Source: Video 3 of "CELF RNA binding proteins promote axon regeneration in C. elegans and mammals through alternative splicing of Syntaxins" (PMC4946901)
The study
The authors cut single axons in living C. elegans with a laser, follow their regrowth, and test the roles of the RNA-binding protein UNC-75 (CELF family) and of UNC-64, the worm Syntaxin (a plasma membrane SNARE protein).

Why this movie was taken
It shows the tip of a regenerating axon of PLM, a touch receptor neuron, in an unc-64(md130) mutant, a partial loss-of-function allele affecting both UNC-64 isoforms. Similar movies were made of wild type (Video 1) and an unc-75 null mutant (Video 2). Green is a fluorescent label of the neuron (probably GFP from the touch-neuron transgene Pmec-7-GFP; not stated for this movie). Worms were immobilised with agarose beads and imaged on a Zeiss LSM710 confocal. Single panel; the printed clock gives time after axotomy, 14h00m to 14h59m, 60 frames, about 1 min apart. The length of the white scale bar and the orientation are not stated for the movie.

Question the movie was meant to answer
How do the shape and position of the regrowing axon tip behave over one hour in this mutant?

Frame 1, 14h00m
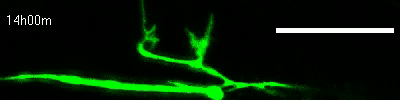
PLM is a touch receptor neuron whose cell body sits in the tail and sends one long, microtubule-rich axon forward along the body wall. After a laser cut, the stump attached to the cell body must reseal, rebuild a growth cone and extend. Actin drives the protrusions, microtubules consolidate them, and new membrane is needed as the surface expands. Syntaxin (UNC-64) is the plasma membrane SNARE that pairs with vesicle SNAREs to drive fusion, best known at synapses. The partial-loss allele therefore probes whether regrowth depends on it, perhaps through membrane or cargo delivery at the tip.

Fourteen hours after axotomy, this neuron has clearly sprouted. A slender process forks and carries two spread endings with short, filopodium-like spikes, one at a sharp bend with a long fine extension. Such endings suggest exploratory growth cones, so reduced Syntaxin has not abolished outgrowth here, though one frame cannot show whether they are advancing.

Close by, a much thicker process ends in a rounded bulb, as a severed axon end often does. The thin process runs on past this bulb and dims, probably as it leaves the focal plane. That stretch may be the shaft leading to the cell body, which would make the bulb the cut end of the detached distal fragment. If the thin process instead sprouts from the bulb, the thick process is the proximal stump. The cell body is out of view and the label fills both, so I cannot decide.

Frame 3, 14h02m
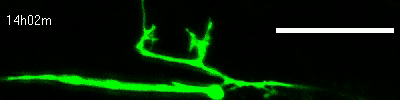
The regrowing neuron is remodelling its endings within minutes while its shafts stay put, which supports the idea that these are live growth cones. At the sharp bend, the thin veil between the spikes narrows, and label fills in along the side that joins the shaft to the fine extension. Cytoplasm may be moving into that route, an early step that could precede consolidation. Both endings also sharpen and brighten after a slightly blurred start, so part of the filling may be a focus change, and two minutes is too short to call it growth.

The other ending pulls its longest spike back slightly, while its opposite arm gains a short, backward-pointing spur. Local actin assembly and disassembly probably drives these changes, since they are confined to the thin protrusions; the shafts are probably held by microtubules. A small, spiky side branch farther along the thin process also becomes distinct, though it was already faintly present and may simply have come into focus.

Neither ending clearly advances. The thick process and its bulb do not change, so they show no sign of regrowth here.

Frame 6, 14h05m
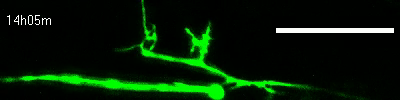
The growth cone at the sharp bend sends out a new filopodium. It emerges from the outer side of the bend by 14h03m, lengthens most over the first two minutes, then slows. Bundled actin assembling at its tip is the likely driver, as a fine process can extend this fast without microtubules. It points away from the fine extension, roughly continuing the line of the shaft, so the neuron is probing a second direction.

The swelling at the bend shrinks meanwhile, perhaps because its cytoplasm and membrane are redistributed. Such a thin protrusion needs little new surface, so it says little about Syntaxin-dependent membrane delivery. On the inner side, the spikes thicken and merge, and one reaches back almost to the shaft. The link to the fine extension is now thinner, so the filling I noted earlier was transient rather than early consolidation.

The other ending reshapes its small spikes without advancing; the shafts and bulb hold still.

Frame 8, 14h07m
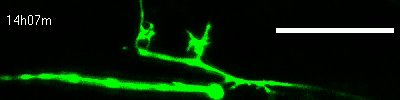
The neuron gives up most of its new filopodium within about four minutes of sending it out. It thins and dims by 14h06m at nearly full length, and by 14h07m only a faint fragment remains, separated from the bend. The actin core is probably disassembling, leaving a thread too thin to see or tilted out of focus, though the fragment could be a severed piece. Either way, this trial direction was not stabilised, perhaps because it lacked firm adhesion or microtubule entry.

At the same growth cone, label fills the webbing beside the fine extension by 14h06m and largely stays. The spike reaching back toward the shaft thins, while another arches over to the fine extension and encloses a second small gap. Cytoplasm may be gathering there, but the earlier filling proved transient.

The other ending thins one arm and shortens its backward spur. The bend and both endings shift together slightly, which suggests tissue movement, not advance.

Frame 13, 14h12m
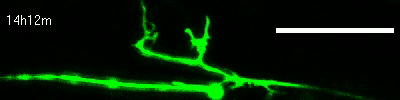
The growth cone at the bend shifts its material from the inner webbing back to the bend itself. The spike reaching toward the shaft fades by about 14h09m, and the curved neck above the bend thickens over the next minutes. Between 14h11m and 14h12m the bend swells and puts out a short, pointed outer spur, while the webbing and the base of the fine extension dim. The fragment of the failed filopodium stays as a faint dot until 14h11m, and the spur points toward it, so actin may be supporting a second protrusion along the same route; part of the dimming could be a focus change. The webbing's filling was again temporary, but the neck is sturdier, which may be the start of consolidation.

The second ending lengthens its longest arm modestly and curls the opposite arm into a blunt tip, while its backward spur rounds up and then shrinks.

The thin process becomes active beside the bulb too. Faint, short-lived protrusions appear along its far side from 14h10m, and a short spike reaches toward the bulb, clearest at 14h10m to 14h11m, but fusion cannot be judged. The thick process has become thinner than at the start. Because the stretch of thin process beyond the bulb brightens meanwhile, a drift in focus probably contributes. With reduced Syntaxin, exploration continues without sustained advance so far.

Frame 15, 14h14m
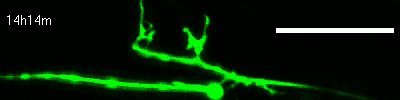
The growth cone at the bend does not keep the material it had gathered. Its outer spur merges into a pointed bend by 14h13m and is gone a minute later, leaving a small rounded turn. The neck, still thick at 14h13m, thins as label returns to the base of the fine extension. This weakens my earlier suggestion that the neck was consolidating. A slight swelling appears on the shaft behind the bend at 14h14m, so some cytoplasm or cargo may be moving through there, although its direction cannot be read.

The second ending regrows its backward spur by 14h13m, then shortens and broadens it. Its longest arm thins below a small knob that ends as a hook, suggesting local actin turnover without extension. Its stalk also thickens, then narrows.

Farther back, the spiky side branch straightens and lengthens slightly, while the spike toward the bulb becomes fainter, giving no support for fusion. The bend, fork and second ending shift together, so this is probably tissue movement rather than advance.

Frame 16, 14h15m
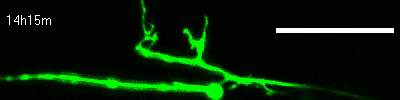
The growth cone at the bend shifts label again, this time from the base of the fine extension into the shaft just behind the bend. The base narrows while that stretch of shaft thickens, and the swelling seen a minute ago becomes less distinct as the shaft around it fills out. Cytoplasm is probably being redistributed on both sides of the bend, though a slight focus change could contribute, and the frames do not show which way it moves.

The inner webbing breaks into smaller knots joined by thin strands. One spike again reaches back almost to the shaft, as it did about ten minutes ago before fading, so this looks like repeated actin-based probing of the same route.

The second ending keeps its backward spur in a narrower form, and its spread centre narrows, without lengthening its arms. Near the bulb, a short knobbed spur becomes clearer, but contact remains unproven. The bend shifts slightly toward the fork together with its fine extension, so this is not evidence of retraction.

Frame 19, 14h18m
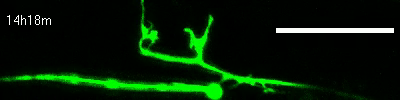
The growth cone at the bend moves material forward again, out of the shaft and into the inner webbing. The stretch of shaft that had filled out thins by 14h16m as the neck briefly thickens. The neck then narrows while the webbing's separate knots merge into broad lobes and the base of the fine extension fills. This order suggests cytoplasm passing through the bend toward the webbing, though focus may contribute and earlier filling did not last.

The bend itself changes from a pointed corner to a smooth curve, shifting slightly toward the fork while the fine extension stays nearly in place. The corner has probably lost a local attachment or been drawn in by tension. The spike reaching toward the shaft shrinks to a stub by 14h17m, then returns as a thin thread, again probing the same route.

The second ending briefly opens a gap in its centre, then refills it. By 14h18m its longest arm is thicker and swings outward, without clear lengthening. The bulb does not change.

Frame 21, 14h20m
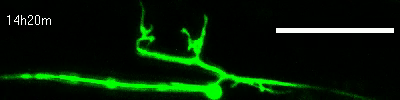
The thin process strengthens its link toward the bulb. The spike between them, barely visible at 14h18m, reaches close to the bulb at 14h19m and by 14h20m forms an apparently continuous bridge. This may be a filopodium making contact, or an existing neck filling with cytoplasm or coming into focus. A neck would make the thin process a branched sprout of the bulb, since it also continues past this junction. A contact could be the regrowing axon meeting its severed distal fragment, with which PLM axons can fuse in other work (PMC7255863), but continuous label does not prove shared cytoplasm here.

The growth cones meanwhile become leaner. At the bend, the webbing's lobes shrink mostly by 14h19m while the shaft behind fills out, so the earlier filling again did not last. The thread probing toward the shaft is clear at 14h19m, then fades. The second ending narrows its stalk and thins one arm behind a small knob. Cytoplasm may be draining back toward the shaft, though a slight tilt that favours the shaft over both endings could look similar.

The side branch trails a finer thread. The bend, fork and second ending shift together relative to the bulb, without advance.

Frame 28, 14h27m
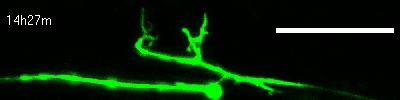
The neuron appears to move a packet of cytoplasm along the thin process toward its growth cones. A bulge sits on the shaft just past the bulb-side junction at 14h21m, spreads into a thicker shaft by 14h22m, and fills the stretch next to the fork by 14h24m. As the shaft thins again by 14h27m, the second ending's stalk stays broad. This order suggests forward flow or transport, though no cargo is resolved.

The second ending hollows its webbed centre into struts around a gap. Its long arm grows a short side spike from 14h22m that persists, and its backward spur extends, then ends in a knob. Actin-based branching is the likely cause.

At the bend, the neck fills into a thick, smooth hook while the webbing and the base of the fine extension thin. The spike beside that extension curls into a faint loop by 14h24m. The extension itself dims, and from 14h21m its visible end no longer reaches the edge of the field, so it has thinned, pulled back or left focus.

The bridge to the bulb thins to a thread, so its earlier strengthening did not last. It still spans the gap, leaving fusion unproven. Neither ending advances.

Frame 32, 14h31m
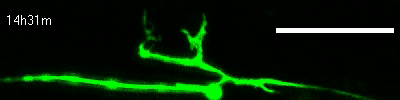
The growth cone at the bend empties its hooked neck. The neck is still a smooth arc at 14h28m, then thins from the webbing side while label gathers lower in the bend. By 14h31m the shaft ends in a blunt stub, with only dim, beaded strands leading to the fine extension. Cytoplasm may have been drawn back toward the shaft. However, the shaft also shifts toward the bulb-side process in the last minute, so a tilt of the endings out of focus probably adds to the dimming. The hook was therefore not consolidated, although the fine extension survives faintly.

The bridge to the bulb stays continuous and thickens, mostly in the last minute, as the adjoining shaft toward the fork narrows. Refilling along the same path favours a lasting neck over a brief filopodial touch, but shared cytoplasm remains unproven.

The second ending fills its central gap by 14h28m, then becomes porous again. Its stalk broadens, then narrows as the fork fills, consistent with cytoplasm draining back. The side branch loses its spikes and smooths. Neither ending advances.

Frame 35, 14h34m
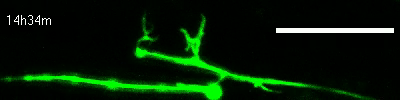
The growth cone at the bend restores its link to the fine extension, so the emptied neck was a passing state rather than lasting loss. The blunt stub remains at 14h32m. By 14h33m a thin arc joins the bend to the webbing, as the shaft behind the bend narrows and the bend rounds into a knob. Cytoplasm has probably refilled a collapsed but surviving strand, although new actin-driven growth or a return to focus could look similar. The arc persists at 14h34m while the shaft thickens again.

The second ending fills its stalk and web at 14h33m, then reopens gaps and narrows within a minute, while its backward spur stays distinct. This is another brief filling without longer arms.

The bridge to the bulb thins to a thread by 14h33m, then thickens only at its junction end, leaving fusion unproven. The bend and fork shift together away from the junction while the fine extension stays in place, so the shaft was probably pulled or displaced, with no tip advance.

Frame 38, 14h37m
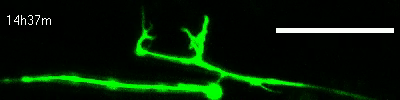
The neuron refills both growth cones at about the same time, as the shaft between them thins. At the bend, the knob still joins the webbing by a thin arc at 14h35m. A minute later a thick hook rises partway along that arc, and by 14h37m it reaches the webbing. This bend-to-web order fits cytoplasm pushing forward through a surviving strand. But both endings brighten just as their shared shaft narrows, so a slight tilt that brings the endings into focus could contribute. The same neck filled by 14h27m and emptied by 14h31m, so its thickness alone does not show microtubule consolidation.

The second ending narrows its stalk at 14h35m, then thickens its long arm at 14h36m and its stalk and web at 14h37m, closing most of the gaps. Its opposite arm thins, so material may favour the long arm, which does not clearly lengthen.

The bridge to the bulb remains a thread. With Syntaxin reduced, the neuron still reshapes its endings quickly, but neither tip advances.

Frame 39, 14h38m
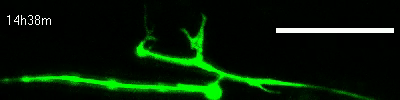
The two growth cones lose label together within a minute, reversing the refilling at 14h37m. The second ending narrows its stalk, thins its long arm and reopens small gaps in its web, while the shaft between fork and bend thickens. At the bend, the thick hook collapses to a faint curl and the fine extension dims as the knob swells. Cytoplasm may have moved back from the endings into their shared shaft, driven by pressure or contractile tension along the process.

The same shaft shifts slightly toward the bulb-side process at this moment, and both endings project to the same side of it. A small roll of the body that carries the endings out of focus and the shaft into focus could therefore explain much of the exchange, although the web's changed structure suggests some real remodelling.

The refilled hook was not consolidated either way, and filling the long arm did not lead to extension. The bridge to the bulb thickens again, consistent with a persisting neck, though shared cytoplasm remains unproven. Neither tip advances.

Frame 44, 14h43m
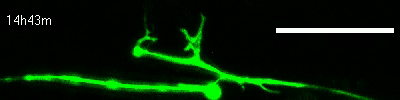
The growth cone at the bend rebuilds its hooked neck for a third time. The loose curl beside the knob becomes an arc by 14h40m, thickens at 14h41m, and by 14h43m joins the base of the fine extension while sending a spike to the inner side. The knob becomes more compact meanwhile, so cytoplasm is probably passing from it into the neck. This repeated reuse suggests that a strand or adhesion along this route survives each emptying.

The second ending narrows its stalk at 14h39m and refills it a minute later, but converts its web into struts around an opening gap. From its lower edge a backward spur emerges by 14h41m and lengthens, probably by local actin assembly, while the long arm thins without extending.

The thin process also puts out a short new spur between the bulb junction and the side branch. The bridge to the bulb thins from about 14h41m, still without proof of fusion. The bend and fork shift together away from the junction, so neither tip clearly advances.

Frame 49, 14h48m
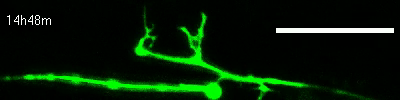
The thin process turns its spiky side branch into a more active ending, the clearest new outgrowth in this interval. The long curved branch shortens and forks by 14h45m, then sends a branched protrusion to the bulb side over the next two minutes. By 14h48m its base gathers into a small swelling with one stout projection. Actin-based branching followed by cytoplasm filling probably explains this, so reduced Syntaxin still permits a growth-cone-like ending to form along the shaft. The nearby new spur fades by 14h45m, and a brief spike on the opposite side shrinks to a bump.

The second ending withdraws its backward spur by 14h45m, leaving a strut that helps enclose a persistent central gap, without clear lengthening of its long arm.

At the bend, the knob broadens into the base of the neck, and thin strands form a small loop on the inner side. The fine extension brightens by 14h48m, probably through refilling or better focus rather than advance. The bridge to the bulb remains thin.

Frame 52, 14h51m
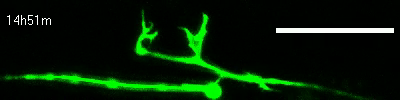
The neuron dismantles the side-branch ending it had just built while filling its two main growth cones. The side branch's swelling breaks into thin crossed spikes by 14h49m, as the adjacent shaft thickens. By 14h51m the long protrusion is gone, leaving one short, oblique spur. Its cytoplasm has probably drained into the shaft as the actin spikes disassembled, so the growth-cone-like ending I described was only a brief attempt.

At the second ending, label spreads from the struts into the web from 14h50m, shrinking the gap and then leaving it only faintly marked. The long arm thickens by 14h51m while the opposite arm's tip thins and the shaft toward the bend narrows. Material is probably favouring the long arm again, as at 14h37m, still without clear lengthening.

At the bend, the knob tapers into a thicker hooked neck and an inner spike becomes stouter, consistent with cytoplasm moving forward. The bridge to the bulb persists as a thin strand. Neither main tip advances.

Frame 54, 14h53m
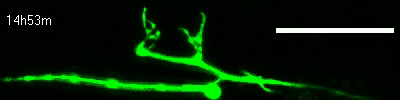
The two growth cones lose label together again, repeating the change at 14h38m. At 14h52m they are still full: the webbing at the bend is broad, and an inner spike trails a fine thread back to the shaft. Within the next minute the neck loses most of its label and the webbing breaks into knots joined by thin strands. The second ending's stalk and long arm also thin, without clear shortening, as the shaft from bend to fork thickens.

Cytoplasm may have been drawn back into that shaft, by contractile tension or a pressure change, leaving pockets along collapsed strands. But the shaft was dim as well as thin while the endings were full, and it shifts slightly toward the bulb-side process as it recovers, which is what a small roll of the body would also produce. The fine extension brightens while the neck beside it empties, so the endings did not simply leave focus as one plane. Real emptying and a changed tilt are probably mixed. The stouter neck of 14h51m was in any case another temporary state.

The side branch thins into a slender spur, and a short spike appears on the opposite side of the shaft. The bridge to the bulb persists, and neither main tip advances.

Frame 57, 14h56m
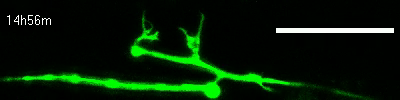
The growth cone at the bend rebuilds its hooked neck yet again, almost entirely in the last minute. The knob keeps a pointed base until 14h55m. By 14h56m it rounds up, a curved neck joins it to the webbing, and the separate knots there merge into a stout, forked lobe. The fine extension and its side loop stay thin and dim meanwhile, so a uniform return to focus does not explain this. Cytoplasm may have been pushed from the knob through a surviving strand, though a change of tilt could help reveal it. The thread probing toward the shaft disappears.

The second ending fills its stalk first, by 14h54m, and then its web, which broadens at 14h56m as the stalk narrows. This could be a pulse passing outward, without longer arms.

The side branch's opposite spike collapses into a small swelling on the shaft. The bridge to the bulb thickens and stays so, favouring a lasting neck without proving fusion. The bend and fork shift together away from the junction while the fine extension hardly moves, so this is probably displacement of the shaft, not tip advance.

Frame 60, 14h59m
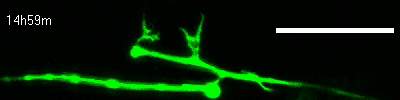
The thin process makes one last brief attempt at a new protrusion. The small swelling opposite the side branch breaks into short spikes by 14h57m, and one extends as a fine thread along the shaft toward the bulb junction at 14h58m, then shortens and dims a minute later. Rapid actin assembly without stabilisation probably explains this, as with the earlier filopodium at the bend.

The growth cones partly empty again. At the bend, the neck broadens at 14h57m, then thins, while the webbing's lobe becomes leaner and the base of the fine extension brightens. The second ending opens its web into a porous mesh as its long arm thickens without lengthening. The bridge thins but persists, with fusion still unproven.

Over the hour, this neuron kept remodelling its endings without sustained advance of either main tip. Protrusion therefore survives reduced Syntaxin, while consolidation appears to fail. Limited membrane delivery could be responsible, but only comparison with wild type could link the stall to the mutation.

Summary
A cut PLM axon must turn actin-based probing into microtubule-supported growth, with new membrane at its expanding surface. In this unc-64 mutant, probing continued all hour without lasting advance. The growth cone at the bend sent out a filopodium from 14h03m and lost most of it by 14h07m. Its hooked neck filled by 14h27m, emptied by 14h31m, and filled and emptied repeatedly afterwards (full at 14h37m, collapsed at 14h38m, rebuilt by 14h43m, emptied at 14h53m, rebuilt at 14h56m). The second ending reshaped its web and spurs, while its long arm thickened and thinned without clear lengthening. The side branch became a growth-cone-like ending by 14h48m and was dismantled by 14h51m. Label often shifted between endings and shafts. Cytoplasm may have moved back and forth, but these exchanges coincided with small sideways shifts of the shafts, so slight rolling of the body through the focal plane probably contributed. Shafts persisted, probably held by microtubules. The bridge to the bulb varied in thickness, leaving fusion unproven.

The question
The movie answers this partly. Tip shape is highly dynamic: spikes, webs and necks change within one to a few minutes. Tip position changes little: the second ending's long arm stays within about a tenth of a scale-bar length, pulling back by 14h04m, recovering by 14h13m and ending where it began. The bend moves mostly with its shaft. The fine extension leaves the field until 14h19m but ends inside it from 14h21m, so it shows no measurable advance and may have thinned, retracted or left focus. Because the true leading tip may be this extension, the answer is incomplete. In the wild-type movie the endings also change shape constantly, but the leading tip finishes about half a scale-bar length farther from its branch point and leaves a smooth shaft behind it. The unc-75 tip, like this one, reshapes without net advance. The contrast fits failed consolidation, but one animal per genotype cannot show that reduced Syntaxin causes the stall.

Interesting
1. Both main endings brighten and dim together, in step with each other and opposite to their shafts (14h37m, 14h38m, 14h53m). This could mean a shared cytoplasmic supply driven by pressure or contractility, or a slight roll of the animal, since the shafts shift sideways at the same moments. I am confident of the pattern and unsure of the cause. Volumetric imaging with a membrane marker would separate them; a calcium reporter and myosin inhibition would then test the mechanism.

2. The bend's pointed corner (14h14m) becomes a rounded knob (14h31m, 14h43m, 14h59m) while its neck repeatedly fails. Material may be accumulating where microtubules cannot enter, as in a retraction bulb. I am fairly sure of the shape change and unsure of the mechanism. EBP-2 comets and a vesicle marker such as RAB-3 would test it.

3. The thick process thins by about a quarter, mostly in the first thirteen minutes, and looks somewhat more beaded at the end. The stretch of thin process beyond the bulb brightens over the same minutes, so focus drift probably explains part of this. That stretch may lead to the cell body, which would make the thick process a detached distal fragment joined or overlain by the bridge; a stump with stalled cargo remains possible. Following it for a day, locating the cell body, and photoconverting a cytoplasmic label on one side of the bridge would test identity and fusion.

